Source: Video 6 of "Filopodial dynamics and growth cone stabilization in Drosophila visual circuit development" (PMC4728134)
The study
The authors culture developing Drosophila pupal eye-brain complexes in a sealed imaging chamber and film photoreceptor growth cones by 2-photon microscopy. They use R7, the deepest-projecting photoreceptor, whose axon ends in the medulla, the second optic neuropil.

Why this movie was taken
To follow living R7 axons that lack the adhesion molecule N-Cadherin (CadN). All photoreceptors carry membrane myr-mRFP (red). About 10% of R7 cells were made CadN mutant (allele CadN405) by MARCM with GMR-FLP and carry membrane CD4-tdGFP (green); the rest of the brain is otherwise wild type. Three sessions are listed in this order: from P + 24% (17 h), from P + 53% (20 h) and from P + 42% (11 h), where P + % is percent of pupal development. Some frames show green only. The file includes title text. The frame interval is not stated for this movie (other long movies in the paper use 30 min); no scale is given in the caption.

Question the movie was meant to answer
How do the position and shape of CadN mutant R7 axon terminals behave over time at different pupal stages?

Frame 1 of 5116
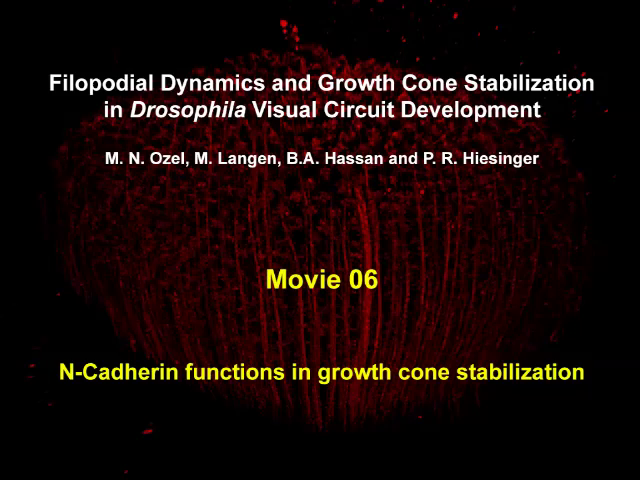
Each unit of the fly eye sends one R7 axon into its own column of the medulla, alongside the R8 axon of the same unit. From other work, R7 growth cones reach a provisional target layer early in pupal life. The terminals then end up deeper, largely because the surrounding neuropil grows as other neurons' processes insert themselves between layers, and they settle in layer M6, below R8 in M3. A terminal must therefore hold on to its target while the tissue expands and its filopodia keep extending and retracting. CadN, a calcium-dependent adhesion molecule that binds CadN on neighbouring cells, is a good candidate for that grip, and fixed CadN mutant brains have R7 terminals ending too shallow. Fixed tissue cannot tell failed targeting from arrival followed by retraction. Filming sparse mutant R7 cells among otherwise wild-type partners can, and it tests what R7 itself needs.

This title card gives no time point. Its backdrop shows myr-mRFP in photoreceptor membranes, with long, roughly parallel axons running over a domed surface dotted with small blobs, probably the medulla with its array of columns. No CD4-tdGFP cells are visible, so the mutant terminals cannot yet be judged; the card's "stabilization" is the authors' conclusion, still to be tested against the recordings.

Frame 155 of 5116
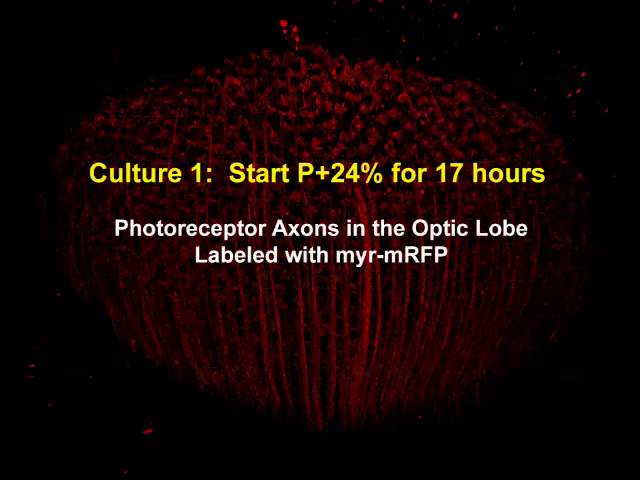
The photoreceptors have not visibly changed, because the same still image remains behind a new label. That label places these axons in the optic lobe: the bundles belong to the projection inside the brain, and the many small blobs of myr-mRFP across the domed surface are probably individual axon endings in their columnar array.

The first recording starts at P + 24%. From other work, R7 growth cones have by then reached their provisional layer, so this session should mainly test whether mutant terminals stay there. If cultured brains develop at about the normal pace, roughly 1% per hour, 17 hours would run to about P + 41%. One caution is that GMR-FLP makes R7 mutant at its final division, so inherited CadN protein could probably support early targeting and delay any defect. No CD4-tdGFP mutant cell is visible yet.

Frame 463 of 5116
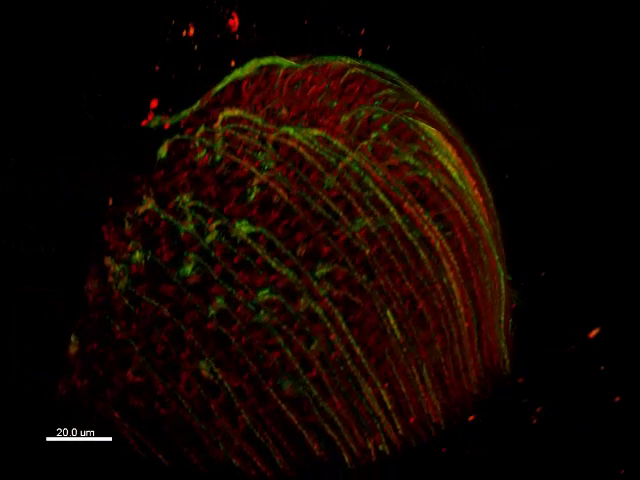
The CadN mutant R7 axons are now visible through CD4-tdGFP, and many have reached the medulla with a growth cone. The labelled axons travel beside neighbours carrying only myr-mRFP, arch over the domed array, and many end in small irregular tufts with short projections, probably filopodia. These scattered endings support the reading of the surface blobs as a columnar array of terminals. Some axons share thick bundles, so losing CadN has not visibly kept these cells out of the common projection.

The tissue itself shows no growth or retraction: the axons keep their shapes while the volume is turned, so this is probably a single time point at or near the session's start. Arrival suggests that R7's own CadN is not needed for long-range pathfinding, although inherited protein could have helped. Whether the mutant tips sit at normal depth, and whether they can hold it, still needs a side view over time.

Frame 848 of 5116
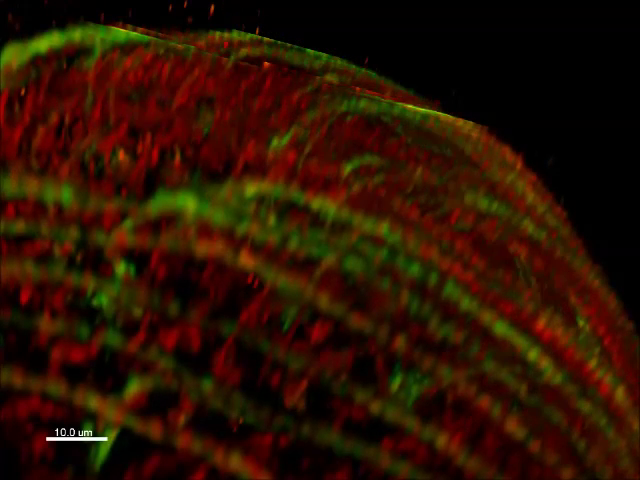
Most CadN mutant R7 axons have reached their normal provisional layer, which argues against a simple failure of initial targeting. In an optical slice through the medulla, the mutant axons leave the surface bundles and pass the R8 level. Their CD4-tdGFP tufts end in the same deep band as the neighbouring terminals carrying only myr-mRFP, less than about 10 µm below R8. The authors' label agrees, and this largely answers the depth question left open earlier.

The growth cones look spread, with thin filopodia, some reaching slightly past the band, so the mutant cells still build a growth cone at the target. CadN on R7 therefore seems dispensable for arrival, although inherited protein could still be helping.

Nothing has grown or retracted: the same terminals persist unchanged in the slice, and the full volume then returns at closer range. Position at one time point says nothing about grip; only the time-lapse can show whether these terminals hold.

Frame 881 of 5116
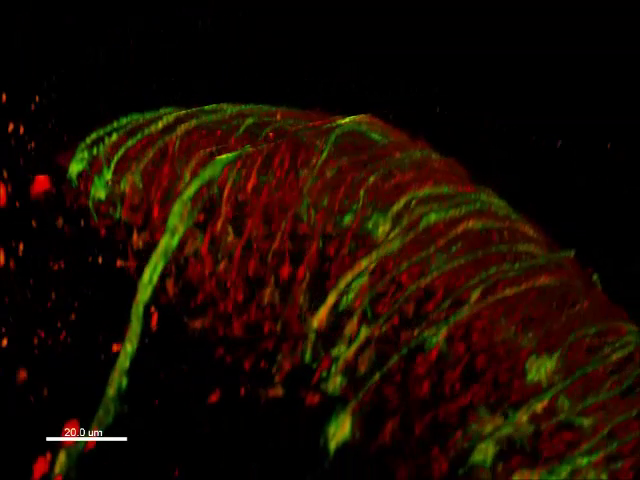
The mutant R7 axons have not visibly grown or retracted here; the volume is only turned and viewed from farther away, so the same terminals persist. The wider view adds that CadN mutant R7 cells are spread through much of the medulla array. Their CD4-tdGFP axons fan out separately over the dome, then bend inward toward the target side among many neighbours carrying only myr-mRFP. Several near the array's rim end in compact growth cones, some trailing thin processes that are probably filopodia. In other work photoreceptor axons enter the medulla in sequence, so the rim may hold the youngest columns, but nothing here confirms that.

One thick bundle carrying both markers runs well past the array. It is probably a group of photoreceptor axons on their way in or out of the imaged block, whose edge cuts it, and it should not be read as mutant overshoot. Stability remains untested.

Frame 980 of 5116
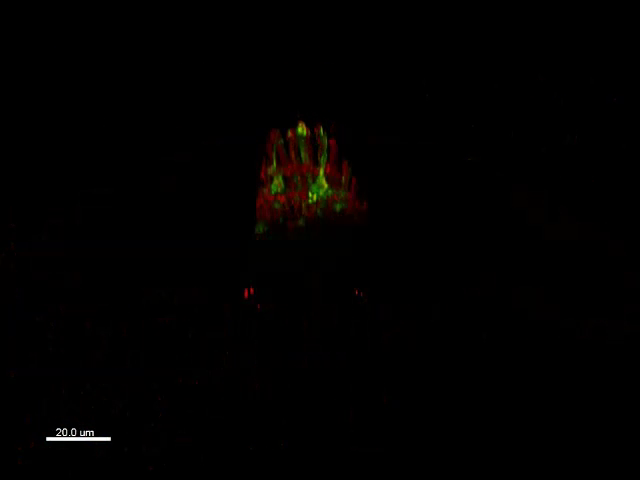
The mutant R7 terminals have not visibly moved. The same axons and growth cones persist while the volume turns side-on, and most then vanish because the display is cut to a small block of columns, not because cells were lost.

The side view shows that CadN mutant axons run down their columns in parallel with neighbours carrying only myr-mRFP, then widen into growth cones toward the target side. Several extend short side processes, probably filopodia, so the mutant cells still explore around their endings.

In the remaining block, myr-mRFP forms two bands, probably the R8 and R7 terminal levels. The two clearest CD4-tdGFP tufts lie below the upper band and reach the top of the lower one, with fainter tufts deeper. That fits passage beyond R8, but some mutants could sit slightly shallow; column curvature and block thickness blur the comparison. These few columns may be the ones followed over time, where grip can be tested.

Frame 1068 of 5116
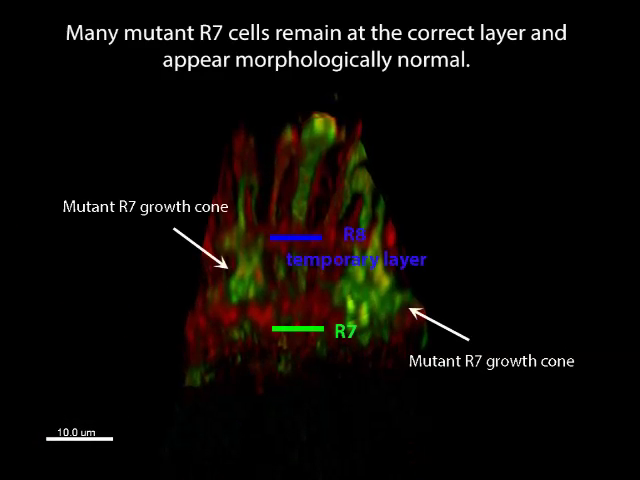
The mutant R7 growth cones have not visibly moved or changed shape; the same few columns are simply enlarged. The authors' labels confirm my guess that the upper myr-mRFP band is the temporary R8 layer and the lower one the R7 layer.

Both marked CadN mutant growth cones lie beyond R8, but not equally deep. One tapers from a thin axon into a compact, splayed ending that stops at the upper edge of the R7 band. The other spreads well into the band, although more than one CD4-tdGFP axon seems to feed this patch, so it may be several overlapping terminals rather than one enlarged growth cone. The shallower ending could be normal variation, the tilt of the view or an early sign of weak grip.

Broad endings at the target fit a growth cone that can form without R7's own CadN. "Remain" is still the authors' claim, since no time has visibly passed.

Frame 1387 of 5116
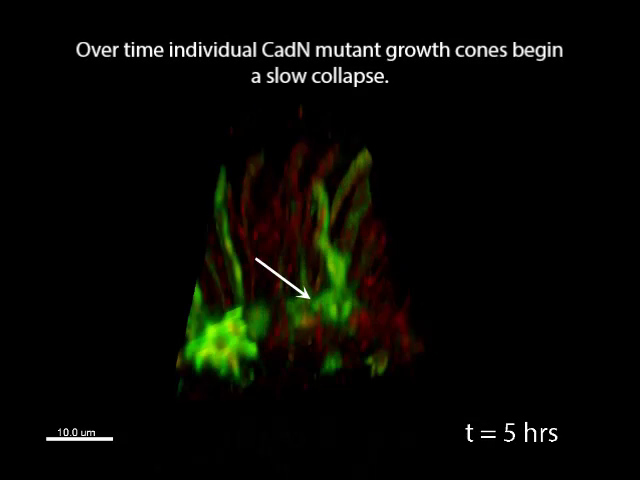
The first real hours of filming show CadN mutant R7 growth cones remodelling while still holding near their target layer. Over 5 h, the followed growth cone changes from a compact tuft into a wider ending with sideways lobes. Its axon thickens just above the ending, most clearly at 3 h, and remains swollen there at 5 h. Actin-driven protrusion therefore continues without R7's own CadN. The swelling need not signal collapse: in the same study's wild-type recordings, a varicosity also forms on the R7 shaft just above the growth cone a little later, from about P + 32%, while the tip stays in place.

The authors call this the beginning of a slow collapse, but the tip has not clearly retracted: it stays near the upper edge of the R7 band. That band and the R8 band have become less distinct, so a small change in depth would be hard to detect.

Columns also shift through the displayed block as the tissue moves. A deeper, star-shaped mutant growth cone, now in view, has broad radiating projections, so any collapse is not synchronous across mutant cells. It is probably a newly included cell, not sudden growth.

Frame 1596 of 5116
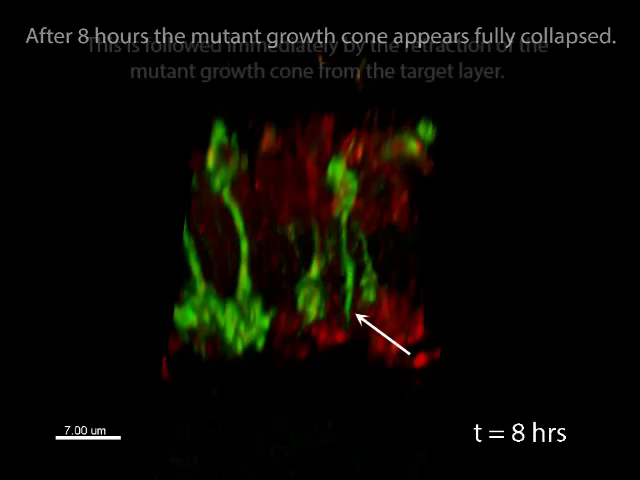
The followed CadN mutant growth cone has collapsed before its tip has left the target. It still has sideways lobes at 6 h, is pared down to a narrow stalk with a small splayed end by 7 h, and by 8 h is a bare, tapered process. That process still touches the upper edge of the R7 band, so loss of spread comes before any loss of depth. Without CadN-based contacts, protrusions probably cannot be stabilised and are withdrawn faster than they are replaced, leaving little membrane to anchor the tip.

Two mutant endings in nearby columns remain broad and fingered at the same moment, so collapse is cell by cell, not general tissue decline. It also comes early: in the same study's wild-type recordings, R7 growth cones are pruned of their filopodia only after about P + 40%, and they keep a rounded ending at the target.

An axon feeding one of these broad endings has a swelling near R8 level much like the one on the collapsing axon, so such a swelling does not mark the cells that collapse. The retraction announced in the incoming label has not yet been shown.

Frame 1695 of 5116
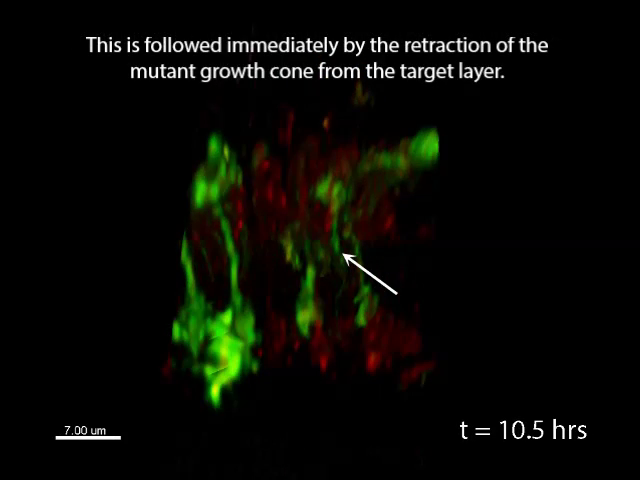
The followed CadN mutant R7 axon has lost its target layer by retracting, the first direct evidence here that arrival can be followed by failure to hold. Its bare tip still reaches the upper R7 band at 8.5 h, with the shaft bent. By 9 h it has withdrawn about halfway toward R8, and by 10 h it lies just below the R8 band, roughly 7 µm back, where it remains at 10.5 h. The slow loss of spread, then quick withdrawal, suggests the last contacts gave way and cytoskeletal contraction pulled the axon back. Faint threads below the tip could be retraction fibres.

Neighbouring mutant endings stay near the R7 band, so the tissue has not simply shifted, though one has narrowed to a compact club and may be collapsing too. Deeper, the large mutant cluster has a process reaching roughly 11 µm beyond the band at 9.5 h, shortened to about 4 µm by 10.5 h. Mutant R7 cells can probably still protrude strongly; what this axon lacks is a stable hold.

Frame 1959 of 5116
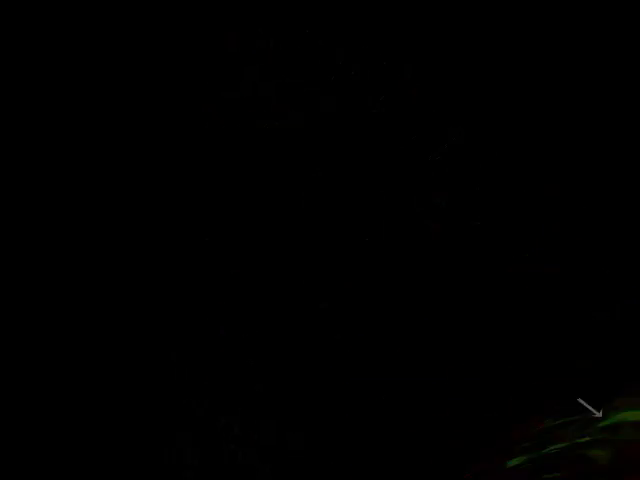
The retracted CadN mutant R7 axon does not re-establish an ending in its target layer during the rest of this session, although its tip is still active. The thick part of the axon backs up another 2 to 3 µm to the edge of the R8 band, mostly by 11 h, and then hovers about that edge. At 16.5 h it pushes a short, narrow process back down, and by 17 h it ends as a thick, tapered stump near R8. Withdrawn membrane probably collects in this stump. Thin threads still run below it toward the R7 band to the end; they are probably retraction fibres or fine probing processes, and they never thicken into a new terminal.

The two neighbouring mutant endings stay at the upper R7 edge to 17 h on thin axons, one as a rounded club, the other as a small, irregular tip. A narrowed shape therefore need not lead to retraction within hours; other adhesion molecules may hold them, and by this age wild-type R7 endings are also being pruned to small rounded tips. The deep cluster keeps one or two processes about 3 to 6 µm beyond the band at nearly every time from 11 to 17 h, so protrusion there is sustained.

The new view fading in has no time label, so nothing can be concluded from it yet.

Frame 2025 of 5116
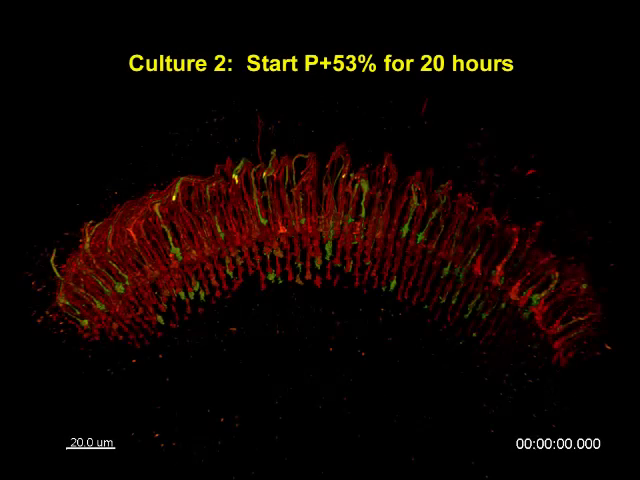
By P + 53%, in a separate brain at the start of its recording, CadN mutant R7 axons are still present across the whole medulla array, so losing CadN has not removed these cells by this stage. Their CD4-tdGFP shafts run down the columns beside neighbours carrying only myr-mRFP and end as compact clubs or tufts without long branches into other columns. Compactness alone is not a defect at this age, because in the same study's wild-type recordings R7 growth cones have also lost their long filopodia by about P + 50%.

The endings seem to lie at several depths, some toward the deepest row of terminals and others nearer a band above it, probably the R8 level. The whole curved block is seen at once, however, so columns at different heights overlap, and a shallow ending cannot be told from one in a column that sits higher. The retraction filmed earlier could leave a mixture of depths in this brain too, though its history was not recorded, and failure to extend as the neuropil grew remains possible. The clock is still at zero, so whether deep endings hold or shallow ones recover is untested.

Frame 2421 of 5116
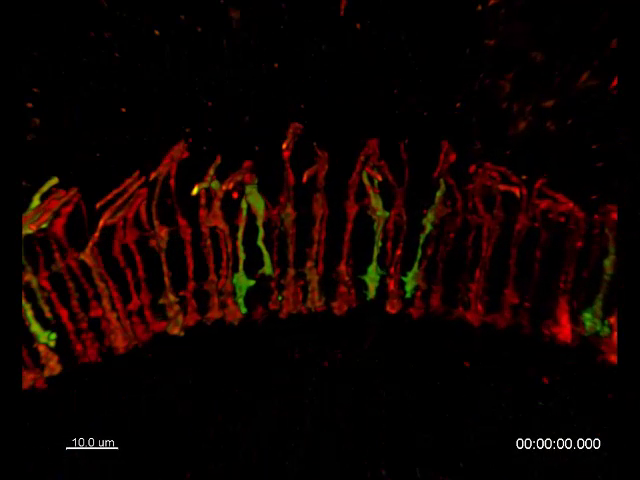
At P + 53%, most clearly resolved CadN mutant R7 endings sit too shallow while their neighbours occupy the target layer. In a thin slice, which removes the overlap of curved rows, terminals carrying only myr-mRFP line up at the deepest edge, with a second row of swellings, probably R8, about 5 to 7 µm above. Several CD4-tdGFP axons end as blunt or foot-shaped swellings at or just below that upper row. Two broad endings still send a narrow tip down to the deep edge or close to it, so loss of position is uneven between cells.

The authors say these axons have already retracted. The first session supports that route, but here the clock is still at zero and nothing has moved. Whether the shallow endings stay put or still extend processes remains untested.

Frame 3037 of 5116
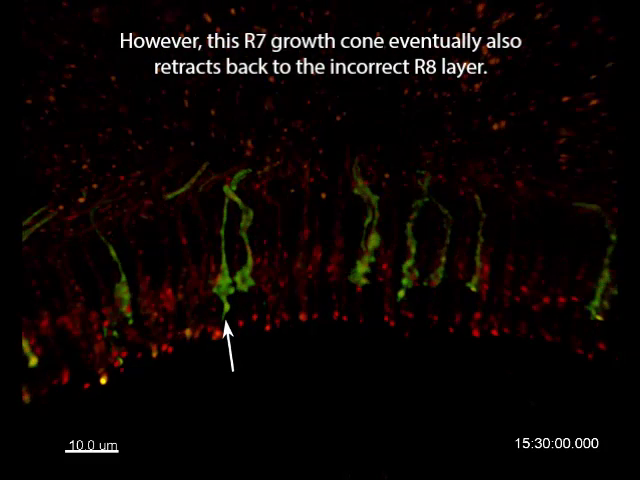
The CadN mutant R7 axons keep losing hold of the target layer at P + 53%, but each on its own schedule. One marked ending drops its short deep tip within about an hour, and by 5 h it is a blunt swelling near R8. The other keeps a narrow extension toward the R7 row through 10 h, though its main body already sits near R8 and spreads sideways toward the neighbouring mutant ending. By 15.5 h this extension is a short, thin spike that stops about 2 µm above the deepest myr-mRFP row. The full retraction the authors announce is not yet visible.

The gap between the shallow endings and the R7 row also seems wider by then. Neuropil growth may be carrying the target away while weak contacts give way, so part of the lost depth could be failure to keep up. Myr-mRFP has dimmed and become punctate, probably through bleaching or breakdown compartments, so wild-type terminal shape and health are hard to judge late.

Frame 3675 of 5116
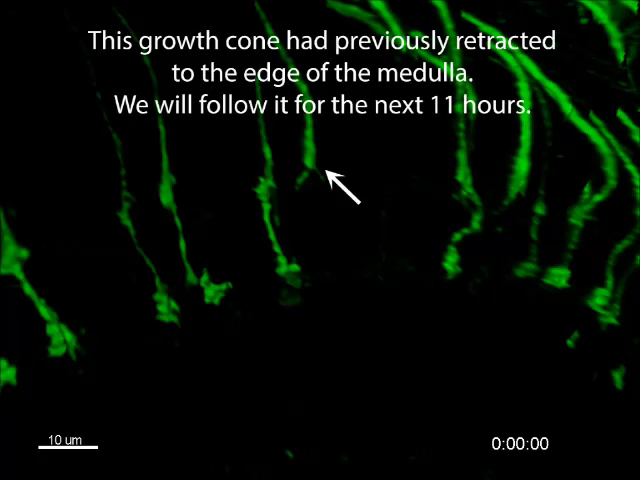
The second followed CadN mutant R7 axon finally gives up its deep extension. The thin spike is still there at about 17.5 h and gone by 19.5 h. At 20 h the body of the ending lies at the labelled R8 level, with a blunt tip about 4 µm below it, roughly midway to the R7 row, so this axon has left the target without pulling back fully to R8. The R8 and R7 rows are then about 9 µm apart, so neuropil growth may still contribute to the lost depth.

A third brain, labelled P + 45% (the caption says P + 42%), again has mixed mutant endings. Many retain tufts in the deep R7 band, while several stop higher. The arrowed axon ends near the medulla edge, roughly 18 µm short of its neighbours' tips, with a thin fork, probably filopodia, suggesting it can still explore. Its earlier retraction is the authors' inference; only the first brain's filming supports that route. The wide gap between bands here fits neuropil growth, and the narrower one at P + 53% could reflect R8's known later descent toward M3. The clock is at zero, so recovery is untested.

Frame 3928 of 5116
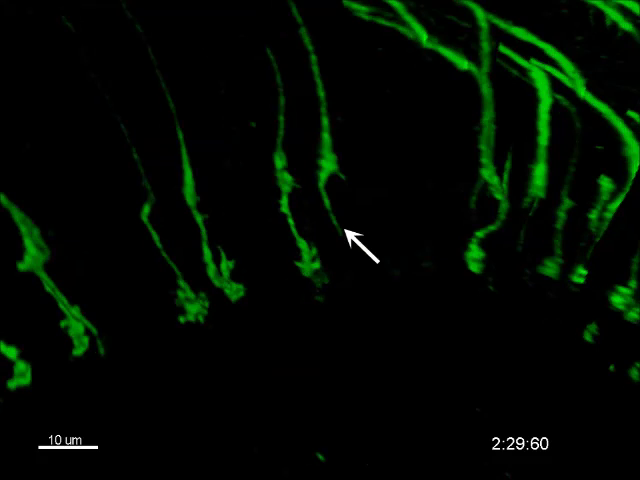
The retracted CadN mutant R7 axon is growing back toward its target, so these cells can still extend after losing their layer. Within the first hour the forked stump sends out a single thin process about 8 to 9 µm long. At 1.5 h the process reaches about 14 µm, only some 4 µm short of the ending next door, but it then shortens to about 11 µm by 2.5 h, 5 to 7 µm short. The stump stays put with short side spikes, so this is new protrusion and partial withdrawal, not the whole axon shifting with the tissue.

The process probably follows cues or a track still present in its column, which would place the defect in holding on. It has no splayed tip and slips back within an hour, so it may be an exploratory filopodium with little adhesive contact.

Most neighbouring mutant endings keep their depth and tufts. One has gained a thin process running beside its ending and slightly past it, and faint threads lie below a thick, blunt ending nearby. Mutant R7 cells are therefore still exploring widely; whether any of these extensions lasts is unknown.

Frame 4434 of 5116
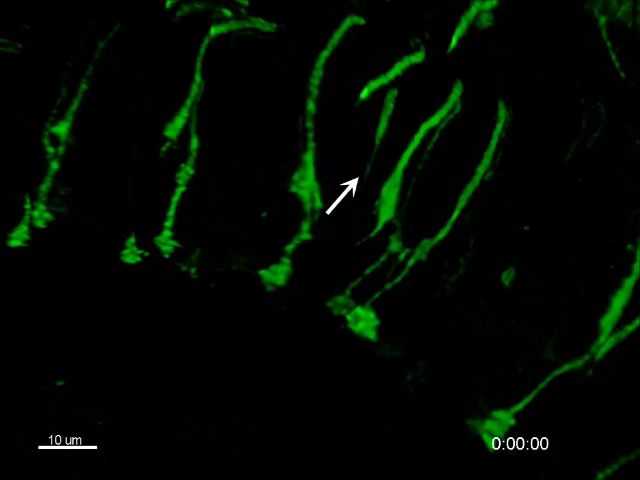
The retracted CadN mutant R7 axon regains its target layer, rebuilds an ending there, and then pushes past it. By about 4 h its process has thickened and comes within about 2 µm of the neighbouring ending's depth. From 4.5 to 5.5 h it widens into a small growth cone with side projections, level with the neighbouring mutants, and it keeps that depth at 8 h. The process was therefore consolidated, probably as microtubules and membrane moved in, and was not only an exploratory filopodium. From about 9 h a thin tip extends a few micrometres past the endings on either side and wavers, and at 11 h it runs roughly 7 µm past them. Without CadN this axon may lack a stable stopping point as well as a grip, though another mutant axon comes into view alongside, so overlap cannot be fully excluded. Whether the tip stays there is unknown.

The thick, blunt ending nearby also sends a process down to target depth by 5.5 h, still there at 8 h, so regrowth is not unique to one cell.

A second field, reset to zero, introduces another axon that the authors call retracted. It ends far above its neighbours' deep tufts, with one thin thread, and its recovery is untested.

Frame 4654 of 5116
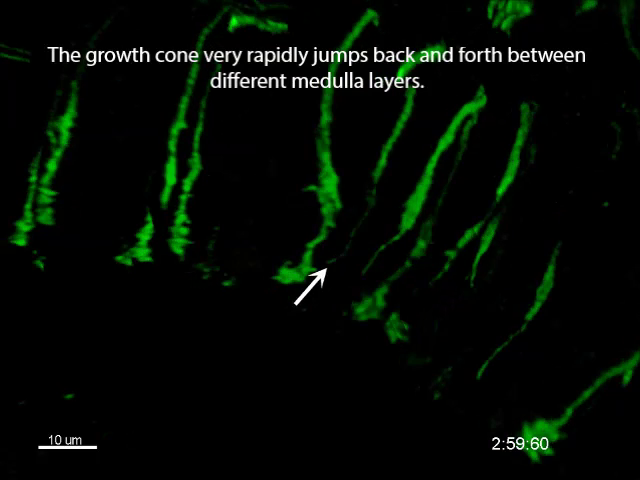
The arrowed CadN mutant R7 axon sends a process all the way back to the target layer within about an hour, faster than the regrowth in the previous field, but the contact does not hold. Its stump and short thread barely change in the first 30 min. By 1.5 h a very thin, beaded process has grown roughly 16 µm to end beside a neighbouring mutant growth cone. By 2 h its tip has slipped back about 6 µm, and by 3 h it reaches the neighbour's ending again, while the thicker shaft has filled further down behind it. Membrane and probably microtubules may be entering a path first opened by an actin-based filopodium.

The tip has no spread growth cone, so it has reached target depth twice without visibly forming a broad hold. This small retreat and return already fits the authors' "back and forth", although such a thin thread is close to the limit of what can be seen.

The thick, blunt ending alongside shortens its spike by 1.5 h, then has a longer one by 3 h, so unstable probing is shared. Tissue shift brings axons in and out of the slice, so the separated tapered endings beyond it cannot be read as new retractions.

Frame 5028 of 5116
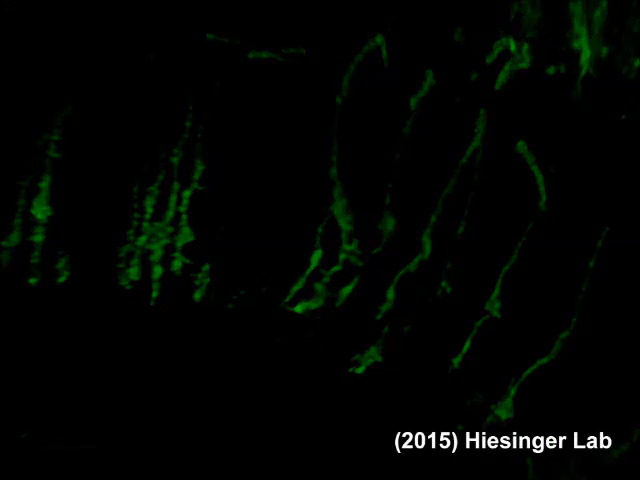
The arrowed CadN mutant R7 axon can reach its target layer repeatedly but cannot keep a stable ending there. Between 3 and 4 h it withdraws by about 13 µm, back almost to its starting stump, a clear return half of the "back and forth". It then grows down again, passing partway at 5 h and reaching the neighbouring mutant ending by 5.5 h. At 7 h it ends there in a small, spread tuft, its nearest approach to a new growth cone. The link to the tuft is thin at 7.5 h and not resolved at 8.5 h, when the shaft ends in a swelling well short of the layer. A thin process reaches target depth once more at 9 to 10 h. At 11 h the shaft ends in a swelling with a short hook, while a separate elongated patch lies at target depth; the patch could be a remnant, a faintly connected tip or part of the neighbouring mutant ending, which now splits into several processes.

Growth machinery therefore works without R7's own CadN; new contacts probably fail to stabilise, and a full retreat and return can take only two to three hours. The thick, blunt ending alongside becomes a long, thin axon reaching deeper by 11 h, so outcomes still differ between cells. CD4-tdGFP dims, probably partly from bleaching, so thin connections may be missed. The last view is the 11 h image fading out.

